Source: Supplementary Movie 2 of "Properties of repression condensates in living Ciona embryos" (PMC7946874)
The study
The authors electroporate fertilised eggs of the sea squirt Ciona intestinalis (type A, also called Ciona robusta) with plasmids encoding fluorescent fusion proteins, and film how nuclear proteins, mainly the transcriptional repressor Hes.a, are distributed and behave in living embryos. Expression is driven by the Sox1/2/3 regulatory region, active in ectodermal cells from about the 110-cell stage.

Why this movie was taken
It is part of the proof of principle for the live imaging assay, using nucleoli as a well-known nuclear body. The marker is Fibrillarin, an integral nucleolar protein, fused to mNeonGreen (Fbl::mNg) and shown here in greyscale; bright bodies are places where it is concentrated. No drug treatment or mutant is mentioned. It is a single-panel, close-up maximum intensity confocal projection (Airyscan). No clock or scale bar is visible in the frames supplied, and the frame interval for this movie is not clearly stated.

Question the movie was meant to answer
How do the Fibrillarin-labelled bodies behave over time in a living embryo, in number, size, shape and position?

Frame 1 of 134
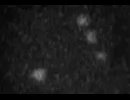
The Fibrillarin bodies are small nucleoli re-forming inside one young nucleus, about 14.5 min after metaphase. The cell, most likely ectodermal because the Sox1/2/3 driver makes its Fbl::mNg, also appears in Supplementary Movie 1 with H2B::mCh. There, its bodies dissolve at mitosis and reappear, and all four seen here lie within one daughter nucleus about 10 by 7 µm, with a fifth just outside this field. Fibrillarin is the methyltransferase of box C/D snoRNPs, which modify ribosomal RNA as it is transcribed. In other animal cells it concentrates in the dense fibrillar component of the nucleolus, around active rDNA. No membrane encloses a nucleolus: rRNA synthesis and many weak protein and RNA contacts hold it together, so nucleoli can round up, fuse, dissolve and reassemble.

Three small bodies form a loose row near the nuclear margin and a larger, brighter one lies apart. Each is only about 0.45–0.6 µm wide, far too small to be a whole nucleus. Their separate positions fit assembly at several rDNA sites, probably, though rDNA is unmarked. Their low contrast fits early reassembly, when little Fbl::mNg has been gathered; the faint haze between them is the dilute protein in the nucleoplasm. The faint internal texture is too poorly resolved to assign to nucleolar subcompartments.

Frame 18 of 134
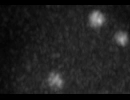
Two Fibrillarin bodies have very probably fused within the nucleus. The outer two of the row drew together stepwise, touched, and by frame 9 were one slightly elongated body, which rounds up by the next frame. Its width, about 0.7 µm, is what two bodies of about 0.55 µm should give if they pool their volumes. Contact, merging and rounding are what surface tension produces in liquid-like nucleoli, as in other animal cells. The body briefly met the field edge, but in Supplementary Movie 1, where the whole nucleus stays in view, the two also become one and no second body re-emerges.

The remaining nucleoli also grow. The third body of the row widens and brightens without a partner, and the distant body gains about 70% in summed signal. Both fit recruitment of Fbl::mNg as nucleoli rebuild after mitosis, alongside a slowly rising nucleoplasmic level; changes in depth add frame-to-frame flicker. All the bodies shift as the nucleus moves and changes shape, and their changing spacing shows movement relative to each other too.

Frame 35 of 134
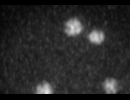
The nucleoli persist as separate, compact condensates and keep growing, as expected while a young interphase nucleus rebuilds them. The larger body, the product of the merger, stays single and roundish and nothing has come back out of it, which strengthens the fusion reading.

It and its neighbour fade together, ragged at their faintest, then recover within a few frames while the distant body stays bright. A shared change of depth explains this better than partial dissolution and reassembly. The recovery overshoots: both members end wider and brighter than before the fade, so the dip is superimposed on real accumulation of Fbl::mNg rather than accounting for it.

The pair has drawn somewhat closer but a clear gap remains. A fourth body enters from the field edge rather than condensing in place; it was already present elsewhere in the same nucleus. It then moves away from the distant body and against the pair's drift. The H2B-labelled outline in Supplementary Movie 1 turns in the same sense during this interval, so rotation of the nucleus, carrying opposite sides in opposite directions, probably explains much of this movement. Nuclear deformation and movement of nucleoli inside it could add to it.

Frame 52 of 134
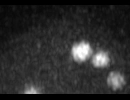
The two neighbouring nucleoli come close without fusing. They approach until their edges almost meet, part slightly, then close again, leaving a narrow gap. Liquid-like nucleoli in real contact should merge, so something probably keeps them apart: separation in depth, or chromatin between them. Nuclear envelopes are not the barrier, because Supplementary Movie 1 shows both inside the same H2B-labelled nucleus.

Late in the interval the pair shifts quickly together, toward a third nucleolus that hardly moves. All of them share that nucleus, so part of the chromatin or nucleoplasm, with the pair in it, is moving relative to the rest while the nucleus also shifts and changes shape.

The pair no longer fades in step as before: the larger body dims first and recovers while its neighbour dims, so they probably change depth separately or the nucleus tilts. Beneath this flicker the nucleoli go on enlarging, the pair to about 0.9 and 0.75 µm, which supports continued Fibrillarin recruitment. The neighbour's brief angular outline does not last. All four bodies remain in view, although the field edge begins to cut off the distant one; there is no sign of mitotic disassembly.

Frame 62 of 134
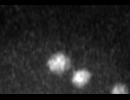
The nucleoli again meet and part without merging, so closeness in the projection is clearly not enough for fusion. As the pair drifts, its smaller member and the dimmer third nucleolus come edge to edge, then a gap reopens and the third slips to the field edge while remaining visible there. It is the same body throughout: Supplementary Movie 1, with the whole nucleus in view, shows no hidden fusion or newcomer. Because all share one nucleus, depth differences or chromatin between them probably keep these two apart, not nuclear envelopes.

The nucleus itself moves by nearly a micrometre, carrying its nucleoli toward the field edge and then partly back; the rounded limit of the nucleoplasmic haze shifts with them. The pair also opens from almost touching to a clear gap and changes its tilt, so nucleoli move inside the nucleus as well. Both members fade briefly together and recover, probably through depth or motion rather than disassembly. The large body's dim flank in this frame is too fleeting to call budding. The distant body leaves the field but persists in the nucleus, so its loss is not dissolution.

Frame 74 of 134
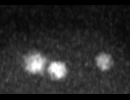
The nucleoli remain separate bodies that are moved about inside one nucleus without fusing, dividing or dissolving. The pair nearly touches, opens quickly to its widest gap of this interval, then gradually closes again to a narrow one. Repeated approach without coalescence fits intervening chromatin, or separation in depth; in simulations of human nuclei a chromatin network does hinder nucleolar coalescence (PMC8613291).

As the gap opens, all three bodies shift the same way and the distant nucleolus reappears briefly at the field edge, because the whole nucleus moves: its H2B-labelled outline in Supplementary Movie 1 shifts in the same direction. Local motion adds to this. The third nucleolus comes fully into view as a compact, rounded body, nears the smaller member of the pair, then separates sharply while the pair tilts. The nucleus's long axis also turns, so rotation or tilting combined with movement through chromatin would explain these changes.

The third nucleolus almost fades out, then regains its compact outline within two frames, which suggests depth change or motion rather than disassembly. The large body's dim flank vanished at once, arguing against budding.

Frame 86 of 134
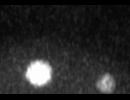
The two neighbouring nucleoli have now fused. After touching and slightly parting once more, they meet along a narrow neck for about three frames, then form a single body, slightly elongated along their former axis, that is round by frame 84 and stays so. On the clock of Supplementary Movie 1, which shows the same event about 23.5 min after metaphase, frames are about 6.6 s apart, so neck to round body takes roughly 20 s. Slow, repeated approach followed by quick merging and rounding is what surface tension would produce in a liquid-like condensate, as at the earlier fusion.

The product is wider than either parent. Measured at the same brightness, it exceeds the width expected from pooled volumes by about a tenth, which its saturation and higher brightness may explain. Mixing alone should not concentrate Fibrillarin, and overlap does not simply add signal in a maximum projection. The third body shows no such rise, so a display change is unlikely. A thicker body that fills more of the focal depth is the simplest reason; compaction could contribute.

Both parents lay in one nucleus, so chromatin or separation in depth probably delayed contact until now. The third body stays separate and drifts toward the field edge.

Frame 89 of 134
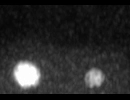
The merged nucleolus holds together as one round condensate, which supports fusion over chance overlap: no second body re-emerges and its size stays about the same. It also stays much brighter than before the merger, so a momentary flicker in focus is an unlikely cause, although a lasting change in depth or a thicker body could still explain it. Its centre is saturated, so any internal mixing or compaction of Fibrillarin cannot be judged, and its changing ragged rim is too brief to indicate budding.

The third nucleolus travels the same way as the merged one by a similar distance, leaving their spacing nearly unchanged at the end. The nucleus that holds both, seen with H2B in Supplementary Movie 1, lengthens along this direction while its centre moves less than the nucleoli do. Nuclear deformation and movement of its contents therefore probably carry them together, more than displacement of the whole embryo. The third nucleolus now comes fully back into view, so its drift toward the field edge did not continue. It dims one frame before the end, then recovers a compact, rounded outline, which fits a passing change in depth better than disassembly. Its mottled interior changes from frame to frame and cannot be assigned to subcompartments.

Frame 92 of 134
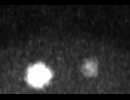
The merged nucleolus and the third one are moving toward each other, with the fastest approach in the first step. Their centre-to-centre distance falls by about a quarter, although the gap left is still a little wider than the merged body. Their net paths lie roughly at right angles rather than in opposite directions, and in the later steps both move partly the same way, so a shared displacement is added to a real change of spacing. Supplementary Movie 1, where the distant nucleolus of the same nucleus stays in view, shows the third nucleolus nearing that one as well, by about a tenth, while the distance between the other two hardly changes. The third nucleolus is therefore probably the one that moves, or shifts in depth, inside an elongated nucleus. Approach alone does not show that the two will fuse.

The merged nucleolus stays single, with a nearly constant size, so the fused state remains stable. The third nucleolus dims over the last two frames and its outline softens. A change in depth is the likeliest reason; early loss of Fibrillarin is possible, but the merged body's saturation would hide a similar decline there.

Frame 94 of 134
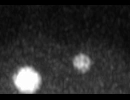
The approach between the two nucleoli in view has reversed, so it was not the start of a fusion. Their centre-to-centre distance grows by about an eighth, while both drift the same way along the field. They do not move as one rigid unit: the merged nucleolus first shifts toward the nearby field edge while the third hardly moves in that direction, then the third shifts the opposite way.

The line joining them tilts as a result. In Supplementary Movie 1 the lines from both to the distant nucleolus, which lies outside this field, turn in the same sense by a similar angle of about ten degrees. All three sit in one nucleus, so that nucleus, or its chromatin, is probably rotating, with some local movement or tilt changing the spacing.

The third nucleolus brightens and regains a compact, round outline. That weakens my suggestion of early Fibrillarin loss and favours a passing change in depth. Its patchy interior rearranges between frames, so it still shows no stable subcompartments. The merged nucleolus remains single and about the same size, although the field edge now begins to clip it.

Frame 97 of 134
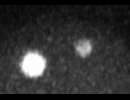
The nucleus moves as a whole and carries both nucleoli, which end displaced by almost the same distance in nearly the same direction, away from the field edge that had clipped the merged one. The rounded limit of the nucleoplasmic haze advances with them by a similar amount, about 0.8 µm, and the H2B-labelled outline of the same nucleus in Supplementary Movie 1 does the same.

The nucleoli do not move in step: the third jumps first while the merged one barely shifts or edges the other way, and then the merged one catches up over two frames. The line joining them tilts steeply and returns nearly to its starting angle, with a spacing about a tenth shorter, so the turning seen in the last interval is not sustained here. A brief rocking or deformation of the nucleus fits, although nucleoli at different depths, recorded at different moments of each stack, could also seem to lag.

The merged nucleolus comes fully into view, still single, round and about the same size, so its fused state persists. The third stays compact despite slight dimming and a changing, uneven outline; neither shows disassembly or fusion.

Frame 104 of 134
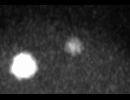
The two nucleoli persist as separate condensates while they travel the same way by a similar distance inside their nucleus, which shifts in that direction by a smaller amount. Their spacing first widens by just under a tenth, then shrinks to about a tenth below its starting value, and finally returns almost to where it began. Nothing here points to lasting attraction or separation. The merged nucleolus keeps a nearly steady distance from the distant one outside this field, as Supplementary Movie 1 shows, so the swing is mainly the third nucleolus moving. Local movement through chromatin, or nuclear tilting in depth, fits this reversal; sampling during each stack could exaggerate it.

Both nucleoli weaken in the middle of the interval. The third becomes faint and ragged, while the merged one narrows and then shows an unsaturated flank, so its saturation no longer hides every decline. Both recover their compact, rounded outlines within a few frames, at about their original sizes. A shared shift in depth, perhaps with motion during the stack, explains this better than loss and reassembly of Fibrillarin. The flank disappears without releasing a second body, so it is not evidence of budding.

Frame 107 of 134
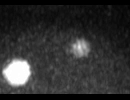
The two nucleoli move apart, well beyond the swings of about a tenth seen in the last interval: their centre-to-centre distance grows by about a fifth. They first shift the same way. Most of the separation comes in the last step, when they move in opposite directions by about half a micrometre in all. The outline of their shared nucleus, seen with H2B in Supplementary Movie 1, hardly changes in that step, so neither displacement of the nucleus nor stretching tissue accounts for it. The third nucleolus also draws away from the distant one, which lies outside this field, while the other two keep their spacing. The third has therefore probably moved within the nucleus, or the nucleus has tilted; motion during the stack at different depths could add to it. One fast step does not show that the separation will last.

Both condensates persist. The third nucleolus shrinks and dims for one frame, then regains its size and brightness, again suggesting a depth change rather than Fibrillarin loss. The merged nucleolus stays single and about the same size. Its newly angular outline appears in only one frame, during fast movement, so it is weak evidence for real deformation.

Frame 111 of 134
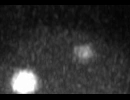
The two nucleoli keep nearly all of their new separation: their centre-to-centre distance dips briefly but ends about 1% shorter, so the sudden parting in the last interval was not just a one-frame jump. Both move toward the same field edge, and so does their nucleus, but they move out of step. The third shifts first while the merged one barely moves, then turns partly back as the merged one continues and is clipped. The line joining them therefore flattens and then steepens, so uniform drift is not enough.

A faint haze with a rounded upper limit encloses both bodies. It is dilute nucleoplasmic Fbl::mNg: in Supplementary Movie 1 the same signal fills the H2B-labelled nucleus well above the cytoplasmic level. The two nucleoli therefore share a nucleus, and its rocking, or movement through chromatin, could explain the shifts.

The merged nucleolus immediately loses its angular outline, and its narrowed core recovers within a frame, arguing against lasting deformation. The third ends dimmer but similar in size, which fits a depth change better than disassembly.

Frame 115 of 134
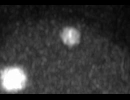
The two nucleoli ride together in their nucleus, which is probably turning. Both drift sideways in the same direction, but over the last two frames the third also moves toward the rounded limit of the nucleoplasmic haze, and the merged one follows only slightly. The line joining them steepens by about ten degrees and their spacing ends about 6% wider, so the separation persists.

The haze's upper limit advances with the third nucleolus, which stays just inside it, so the nucleus moves too. In Supplementary Movie 1 the lines from both nucleoli to the distant one outside this field also turn in the same sense, by about 15–30 degrees. Rotation of the whole nucleus explains this common turn, while the unequal angles leave room for tilting in depth or slow movement through chromatin.

The third nucleolus brightens clearly by the middle of the interval and stays compact, so its earlier dimming was probably a depth change. Its bright internal streak moves between frames and marks no stable subcompartment. The merged nucleolus remains single and similar in size.

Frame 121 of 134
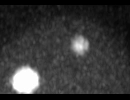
The nucleus and both nucleoli move as one compartment, within which the nucleoli draw somewhat closer. The pair first drifts toward the field edge, which clips the merged nucleolus, then turns back. The rounded limit of the nucleoplasmic haze and the H2B-labelled outline of the same nucleus in Supplementary Movie 1 move out and back with them, although less far.

Their spacing widens briefly, shrinks by roughly 15% in one step as the merged body turns back first, then holds nearly steady. It ends about 8–9% shorter, so part of the earlier separation is undone. The same step appears in Supplementary Movie 1, where the merged body is not clipped, so the field edge did not create it. The third nucleolus also ends further inside the haze limit, so its advance toward that limit was temporary. The nucleus becomes rounder in outline at this time, so deformation or tilting, or slow movement through chromatin, could produce the change; motion during the stack could exaggerate the abrupt step.

Both condensates keep similar sizes. The merged body's ragged rim smooths within two frames, and the third brightens then dims, so neither shows budding or disassembly.

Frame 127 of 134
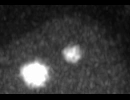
The two nucleoli close up strongly by moving within their shared nucleus, or by its tilting. Their centre-to-centre distance falls by about a third, leaving a gap narrower than the merged body and than at the reversed approach around frame 92. The third moves inward from the limit of the nucleoplasmic haze, which stays roughly in place, while the merged one first shifts outward and then turns toward it. In the last, fastest step they move in opposite directions, so shared drift cannot explain the approach.

Movement of rDNA-bearing chromatin could carry them together; a nucleus tilting in depth could also shorten their projected spacing without a real approach. The haze, dilute nucleoplasmic Fbl::mNg, has become clearer, as expected if tagged protein is still accumulating in this nucleus.

The two have not touched, and the earlier reversal warns against predicting fusion. The merged body's ragged, narrowed phases and the third's brief dimming both recover, so neither indicates disassembly.

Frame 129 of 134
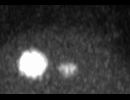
The two nucleoli swing around each other, as if their shared nucleus or its contents are rotating. The merged nucleolus moves toward the haze limit while the third moves away from it in both steps, so the line joining them turns by almost 40 degrees in a consistent direction. Drift of the whole embryo cannot do that. Nuclear turning or flow of rDNA-bearing chromatin could; the rounded haze outline changes much less than the nucleoli do, which is compatible with either in a nearly round nucleus.

Their centre-to-centre distance shrinks by about a fifth, all in the first step, and then holds while the turning continues. The gap is now less than half the merged body's width, but there is no contact or neck. The shortening may therefore come partly from tilt in depth, and my reading of a real approach should be held more loosely.

The third nucleolus ends dimmer, ragged and flattened along its direction of travel, while the merged one stays round and at most slightly wider. Depth change or motion during the stack is likelier than Fibrillarin loss, although recovery has not yet been seen.

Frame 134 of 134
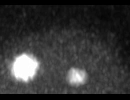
The two nucleoli separate again, so their close approach did not lead to fusion. The swing continues for one more step, about 14 degrees, at unchanged spacing, then turns back as they part. Their centre-to-centre distance ends about 50% larger, most rapidly between frames 131 and 132, leaving a gap about as wide as the merged body. The line joining them returns to its angle at frame 129, so this swing was not a sustained rotation. Back-and-forth tilting of their shared nucleus, or chromatin movement within it, fits better. The nucleoplasmic haze still arches over both.

The third nucleolus fades further, then brightens and rounds up within two frames, supporting a depth change over Fibrillarin loss. The merged body stays single; its slight narrowing and angular rim are no larger than earlier fluctuations.

Across the movie, nucleoli in one nucleus grow as Fbl::mNg accumulates after mitosis, move with and within that nucleus, and fuse twice, as liquid-like condensates would. There is no convincing fission and no mitotic disassembly.

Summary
Nucleoli form where rRNA is made. Fibrillarin, which modifies that RNA, concentrates in them, and no membrane limits their mixing. Supplementary Movie 1 shows the same nucleus with H2B::mCh and a clock. It gives about 6.6 s per frame, so this movie runs from about 14.5 to 29 min after metaphase, if that rate holds to the end.

In frame 1, Fbl::mNg marks four small nucleoli, 0.45–0.6 µm wide, in one young daughter nucleus; a fifth lies outside the field. Two fuse around frame 9. All then grow and brighten through about frame 60–80, while the nucleoplasmic haze also rises. Two neighbours repeatedly near each other and part, then join through a neck at frames 79–81 and are one round body by frame 84.

The product stays single to frame 134. The third nucleolus persists, closing in by frame 129 and parting again without fusing. The nucleus shifts, turns and changes shape, and nucleoli also move within it. No mitotic disassembly is seen.

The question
The movie largely answers it. Number in this nucleus falls from five to four to three through two fusions (about 15.4 and 23.5 min after metaphase), although bodies crossing the field edge hide this. Size rises gradually in every nucleolus: the pair's smaller member roughly doubles in width, to about 0.9 µm, by frame 80. It also rises at each fusion, the first as pooled volumes predict and the second somewhat more, inflated by saturation. Growth is slow after that. Shape is mostly round; the second fusion goes from neck to round body in about 20 s. Positions change with nuclear movement and turning, and through reversible approaches inside the nucleus (frames 92–94 and 127–134). I saw no convincing fission. Liquid-like behaviour is supported, but projection and saturation prevent proof of contact in depth or of material properties.

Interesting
First, the second pair neared contact repeatedly for about 4 min (from frame 43), then merged and rounded in about 20 s; in human cells rounding takes hours (PMC6879204). Chromatin may delay contact, as simulations suggest (PMC8613291), or the two may have been separated in depth. Confidence in the timing is high, in the barrier moderate to low. Full 3D filming of Fbl::mNg with chromatin would test it.

Second, brightness jumped at both fusions, which mixing alone should not cause. Small bodies that do not fill the focal depth should look brighter in a maximum projection when they become thicker; compaction or recruitment remains possible. Confidence in the brightening is high, but in a biological cause low. Unsaturated stacks measuring total signal before and after fusion would separate them.

Third, small and large nucleoli grow together while nucleoplasmic Fbl::mNg also rises, so rapid ripening, in which large droplets grow at the expense of small ones, is not evident within one nucleus. Continuing supply after mitosis probably feeds each, perhaps at active rDNA. Confidence is moderate for growth, low for the role of rDNA. FRAP for exchange, an rDNA marker and RNA polymerase I inhibition would test this.

